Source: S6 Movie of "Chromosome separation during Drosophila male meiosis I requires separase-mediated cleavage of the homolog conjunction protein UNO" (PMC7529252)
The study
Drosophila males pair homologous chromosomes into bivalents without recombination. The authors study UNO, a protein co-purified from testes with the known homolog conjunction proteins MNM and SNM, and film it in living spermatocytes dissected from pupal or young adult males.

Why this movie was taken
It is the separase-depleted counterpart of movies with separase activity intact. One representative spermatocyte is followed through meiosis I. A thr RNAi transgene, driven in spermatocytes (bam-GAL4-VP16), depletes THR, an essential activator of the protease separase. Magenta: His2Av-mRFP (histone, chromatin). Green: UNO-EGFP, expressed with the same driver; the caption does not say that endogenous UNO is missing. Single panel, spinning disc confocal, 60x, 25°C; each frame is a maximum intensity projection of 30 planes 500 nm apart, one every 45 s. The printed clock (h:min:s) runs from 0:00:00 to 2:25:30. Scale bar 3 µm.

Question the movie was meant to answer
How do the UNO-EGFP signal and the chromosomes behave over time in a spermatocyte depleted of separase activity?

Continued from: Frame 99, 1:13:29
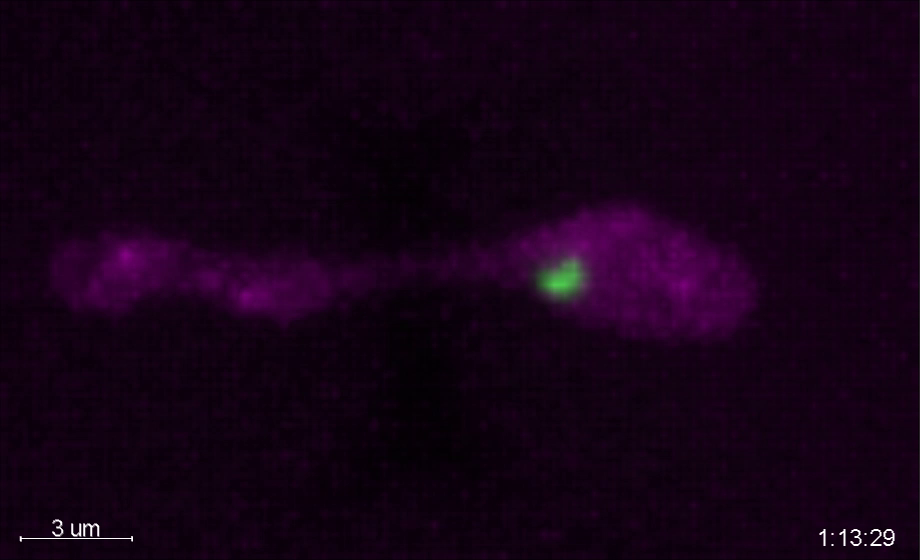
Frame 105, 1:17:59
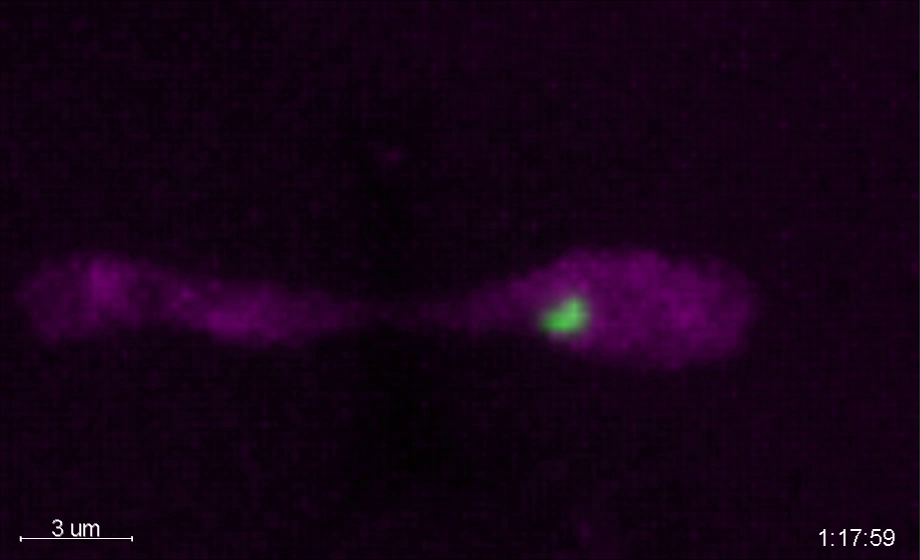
The spermatocyte has nearly finished pinching its cytoplasm, but its chromatin still runs through the constriction. From about 1:14:59 the two histone-poor wedges almost meet at the bridge, whose His2Av-mRFP signal is faintest and narrowest exactly there. This fits a furrow squeezing the strand, rather than only the earlier spindle elongation stretching it. Total length grows by less than 1 µm, to just under 20 µm, so the fast pulling phase is over. Chromatin remains faintly continuous, so neither breakage nor abscission is shown.

Both chromatin masses lose contrast in their brighter patches, and the larger becomes a smoother, slimmer oval, consistent with continued decondensation into interphase-like nuclei.

UNO-EGFP hardly changes: it stays one compact spot at the base of the bridge, within the larger mass and well away from the furrow. X-Y conjunction probably survives there, and the spot's position gives no sign that UNO-marked chromatin is what holds the bridge together.

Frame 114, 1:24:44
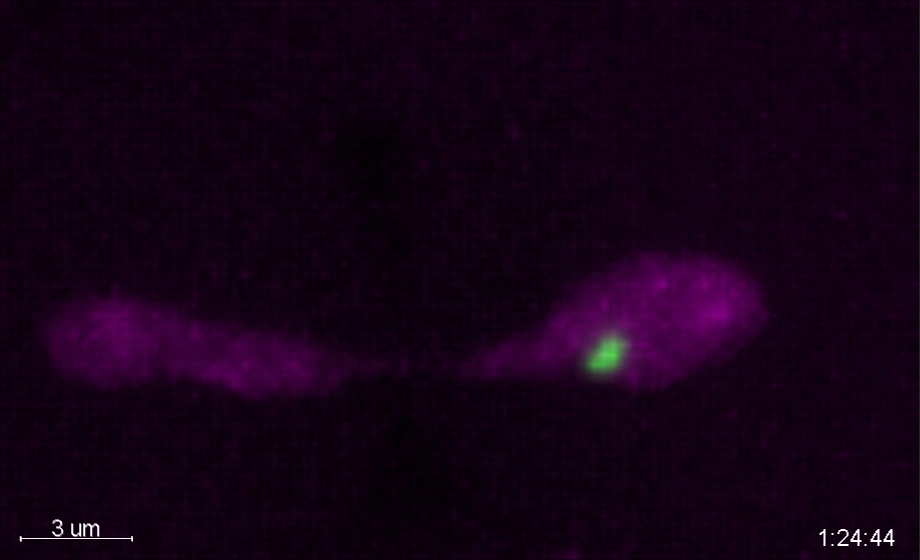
The spermatocyte has stopped elongating and is now thinning the last chromatin connection between its daughters. Overall length stays near 19 to 20 µm, but the His2Av-mRFP strand at the constriction fades to a barely detectable, discontinuous-looking thread by 1:22:29 to 1:24:44. Since the thread has little fresh pulling on it, squeezing by a nearly closed furrow or slow retraction of chromatin into the daughters probably thins it. Very stretched DNA could fall below detection, so breakage is not proven.

The two chromatin masses also pivot gradually, from nearly straight to a shallow V hinged at the furrow. This suggests that the daughters are bending about a flexible intercellular link as the rigid spindle is lost, although neither is labelled. The histone-poor wedges become less distinct, perhaps because the daughters settle against each other.

UNO-EGFP remains one compact, undivided spot, now at the lower flank of the larger mass as it tilts. About 40 minutes after decondensation began, UNO is still not removed, and the presumed X-Y link shows no sign of splitting.

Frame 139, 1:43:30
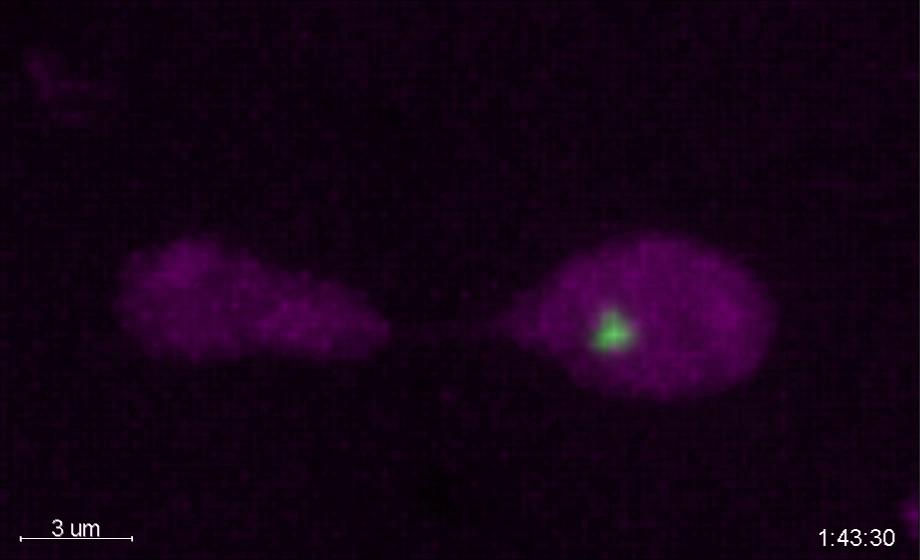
The two daughters are relaxing into interphase-like nuclei while chromatin apparently still tethers them. Their combined chromatin shortens gradually from about 19.5 to just under 18 µm, as the smaller mass retracts and thickens and the larger one rounds from a tapered oval to about 4.5 µm across. Its smooth edge and fairly even His2Av-mRFP signal suggest a re-formed envelope filling with decondensed chromatin, though no envelope is labelled. Shortening probably reflects loss of spindle tension and drawing-in of the stretched chromatin.

Both masses still taper toward the constriction, and at 1:40:30 a faint thread again spans it, so the discontinuous look earlier was probably a detection limit rather than breakage. The V straightens at 1:27:44, returns at about 1:35:15 to 1:36:45 and straightens again by 1:39:45. This flexing suggests that the daughters swing about a pliable intercellular link.

UNO-EGFP stays one spot but becomes broader and more triangular after about 1:37:30, now projecting within the nucleus. Its peak dims while its total signal changes little, so loosening chromatin or rotation probably reshapes it. It has not split or dispersed, so nuclear reassembly without active separase appears insufficient to remove UNO.

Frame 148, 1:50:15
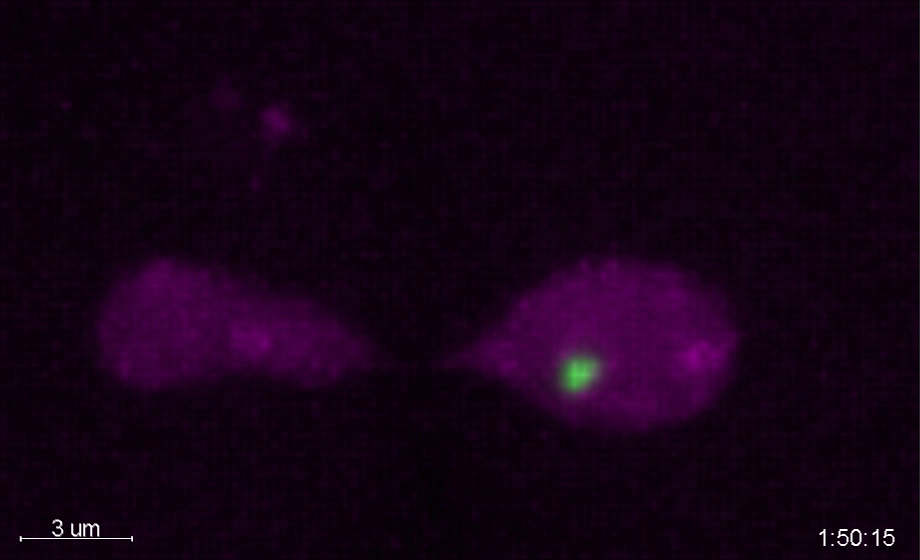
The daughters hold their interphase-like state, still apparently tethered, while the larger nucleus keeps some local chromatin organisation. Overall length stays near 17 to 17.5 µm, so the earlier shortening has nearly stopped. The visible gap narrows from about 2.6 to 2 µm by 1:45:00 and then holds, as both masses, especially the larger, show tapered tips aimed at the constriction. The larger nucleus is now teardrop-shaped, probably because trapped chromatin keeps drawing it toward the unresolved link.

Denser His2Av-mRFP foci stand out in the larger nucleus, on the side away from the bridge. They shift between frames, but they are not new: a denser patch has marked that side since before 1:43:30, with similar contrast. This favours clustered heterochromatin that survived decondensation over early condensation for meiosis II, and most chromatin remains diffuse.

UNO-EGFP becomes rounder and compact again with little change in total signal, so the triangular shape probably reflected rotation or reversible spreading. UNO still sits as one spot, neither split nor dispersed, well apart from these foci.

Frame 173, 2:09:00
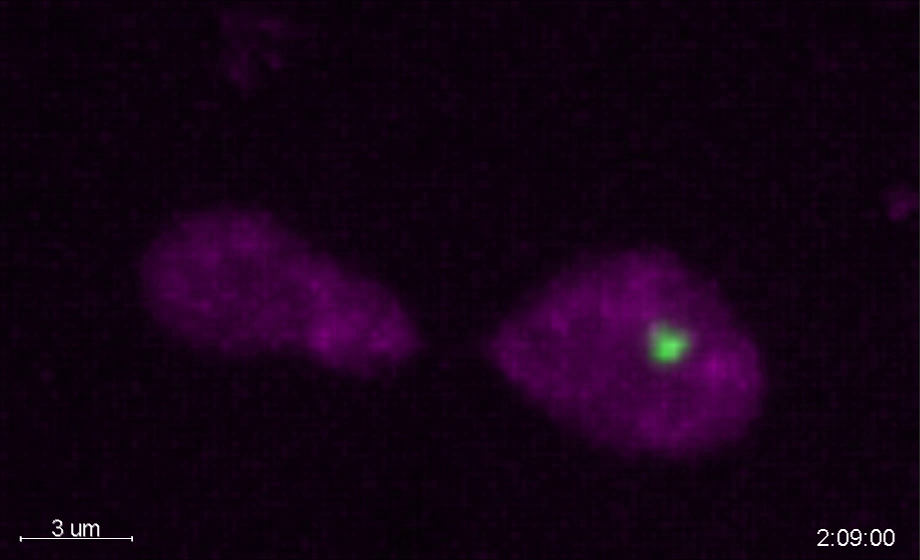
The daughters remain in their interphase-like state, with nuclei still filling out and no entry into meiosis II apparent. The larger nucleus widens from just under 5 to about 5.7 µm, and its drawn-out tip shortens and blunts, probably through nuclear import and relaxation of trapped chromatin. The smaller one's narrow end also thickens. Both still point at the constriction across a gap of about 2 µm. Only traces of the thread are detectable there, so continuity remains uncertain.

The His2Av-mRFP foci change but never spread into general condensation, which weakens early meiosis II condensation as their explanation and favours local heterochromatin clustering.

UNO-EGFP moves from the bridge-side flank deeper into the larger nucleus, mostly between about 1:56 and 2:03, ending within roughly 2 µm of the foci. Rotation of the nucleus or chromatin rearrangement could carry it. Nearly 90 minutes after decondensation began, UNO is still one bright, undivided spot, as expected if its removal needs separase.

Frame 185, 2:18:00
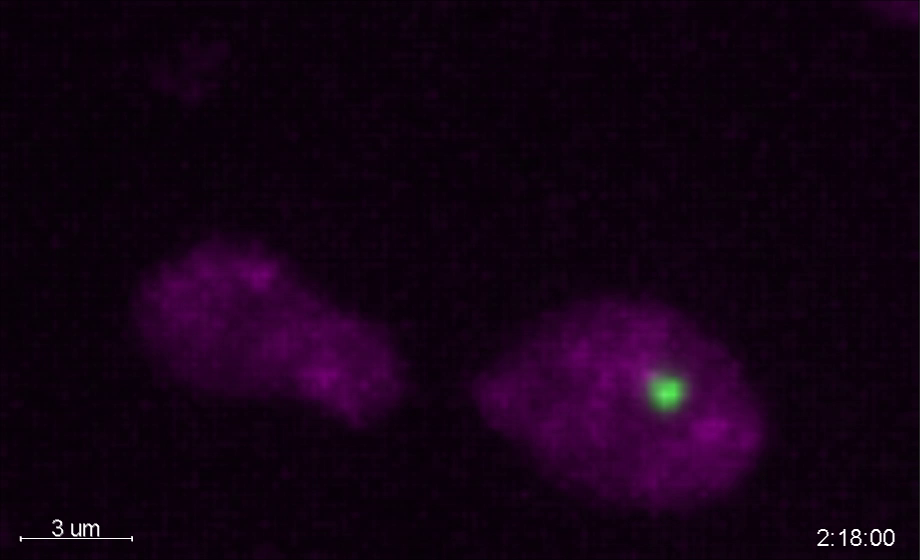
The daughters hold the same interphase-like state, with no new sign of chromatin release or entry into meiosis II. The larger nucleus keeps enlarging slowly, its projected area growing by about 7% in nine minutes, much as before, so nuclear filling has not stopped. The smaller one also thickens slightly. Total chromatin length remains near 17 µm. Both nuclei move together by about 1 µm, which looks like drift of the whole pair. Each still points at the constriction across a gap of just under 2 µm. A faint thread seems to cross it at 2:10:30 and is then undetectable, so a residual tether is likely but unproven.

Small His2Av-mRFP foci persist in the larger nucleus, and similar ones show in the smaller, at its narrow end and outer margin. Their presence in both daughters without general condensation again favours heterochromatin clustering.

UNO-EGFP keeps its place in the larger nucleus, less than 2 µm from the foci, so its earlier inward move has ended. It is still one bright, undivided spot, and none appears in the smaller nucleus. UNO therefore remains stably on presumed X-Y chromatin, as expected without separase cleavage.

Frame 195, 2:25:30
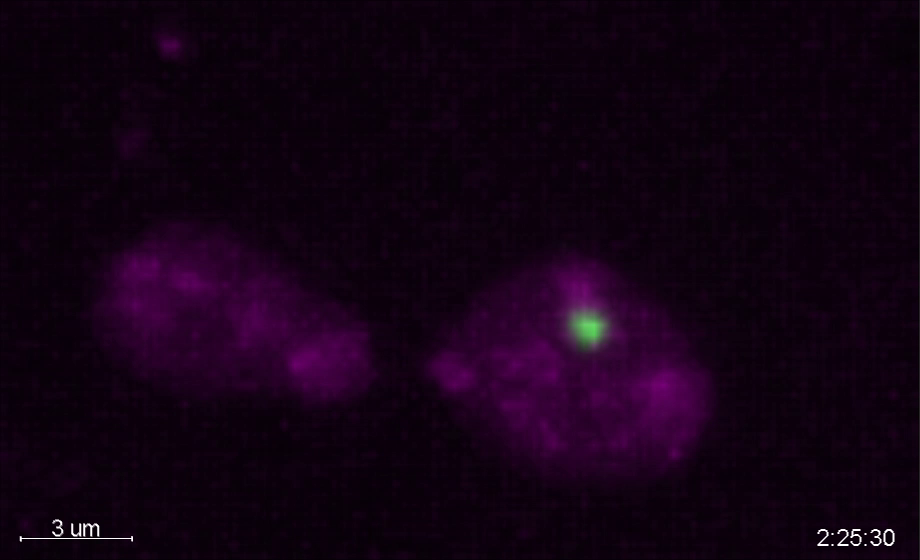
Both daughters now reorganise their decondensed chromatin into more distinct territories, without releasing UNO or visibly resolving the link. In the larger nucleus, a denser His2Av-mRFP patch appears by about 2:20:15 between the UNO-EGFP spot and the nuclear margin, then sharpens into a short column. Denser regions also mark the far rim and bridge-side tip, with dimmer chromatin between. The smaller nucleus develops a discrete knob at its narrow end. Chromatin contrast in the larger nucleus rises by about a third, having been nearly level since 1:50, so early condensation for meiosis II becomes more plausible than before. In other work interkinesis lasts about 54 min (PMC5957430), so such an entry would be late. Heterochromatin clustering remains possible.

UNO moves about 1 µm relative to its nucleus, toward that column, and its distance from the far-side foci grows from about 1.5 to nearly 3 µm. The column may be the X-Y chromatin, drawn toward the envelope.

UNO thus ends the movie as one bright, undivided spot in one daughter, about 100 minutes after decondensation began. Chromosome segregation failed despite cytoplasmic constriction, supporting a separase requirement for UNO removal, though the movie does not show direct cleavage or which bivalents formed the bridge.

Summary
Drosophila male homologs lack crossovers, so conjunction proteins must hold bivalents together until anaphase I. This spermatocyte begins with three chromatin territories and one bright UNO-EGFP spot, presumably on X-Y (0:00:00). Much weaker dots also lie on autosomal chromatin. Its nucleus loses its histone barrier before 0:01:29, and the bivalents condense. They then move erratically, probably on spindle microtubules: the autosomes meet at 0:12:41 and X-Y joins by 0:17:11.

The group loosens into a chain at about 0:36–0:38. Lobes pull apart and one pair recoils (0:39:02–0:41:18), as if homologs were pulled but still tethered. Chromatin decondenses from about 0:41 without cleanly parting. It stretches from about 9.5 to 13 µm between 0:49:31 and 0:54:00, then to 19 µm by 1:13:29, while a probable cleavage furrow closes on the bridge. The thread becomes barely detectable by 1:24:44, and the two masses relax into interphase-like nuclei. Denser territories appear at the end. Cell-cycle exit and furrowing therefore proceeded although chromosome release failed, and UNO stayed in one daughter to 2:25:30.

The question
With separase activity depleted, the main UNO-EGFP spot persists, bright and undivided, from prophase through attempted anaphase, decondensation and furrowing, to the end (0:00:00, 0:44:17, 1:24:44, 2:25:30). It stretches, spreads and compacts again, but its total signal shows only modest changes and no abrupt loss. In the separase-active companion movie (S4, same driver and uno+ background), the spot vanishes between 0:32:15 and 0:33:45, and the chromosomes are about 12 µm apart by 0:35:15. Here they condense and congress (0:12:41), then fail to segregate, forming a bridge (0:54:00–1:24:44).

Together the two movies support the conclusion that UNO removal needs separase. They do not show direct cleavage; in other work, UNO carries a separase site whose mutation blocks both its loss and homolog separation (PMC9767379). Faint autosomal dots, about 1% as bright as the X-Y spot, can be seen repeatedly until about 0:16 but not followed reliably later, so autosomal UNO persistence is untested here.

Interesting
1. The bridge runs through the furrow, while the UNO spot stays at its base and then inside the larger nucleus (1:13:29–1:24:44). Unreleased autosomal conjunction probably forms it. THR depletion gives no meiosis I bridges in mnm or snm mutants, so sister cohesion alone is unlikely (PMC4847790). Moderately confident. Chromosome-specific FISH and a brighter UNO tag that follows autosomal dots through the bridge would test this.

2. Loosening begins about 35 minutes after nuclear permeabilisation, close to anaphase onset at about 33 minutes on the clock in the companion movie. Decondensation and furrowing follow. Unresolved chromosomes apparently do not block exit from meiosis I or constriction, as reported for THR depletion (PMC4847790). Fairly confident; whether abscission occurs is unknown. Labelled tubulin, cyclin B and a furrow marker would test timing and completion.

3. Late denser territories appear, including a column beside UNO (about 2:20–2:25), as chromatin contrast rises. This could be the start of meiosis II condensation. Interkinesis normally lasts about 54 min (PMC5957430), yet no second envelope breakdown is seen about 100 min after decondensation began, so progression may be delayed by the bridge or by imaging. Low confidence. Longer filming with HP1, a centromere marker and tubulin would distinguish condensation from heterochromatin clustering, and would show whether UNO survives a second division attempt.

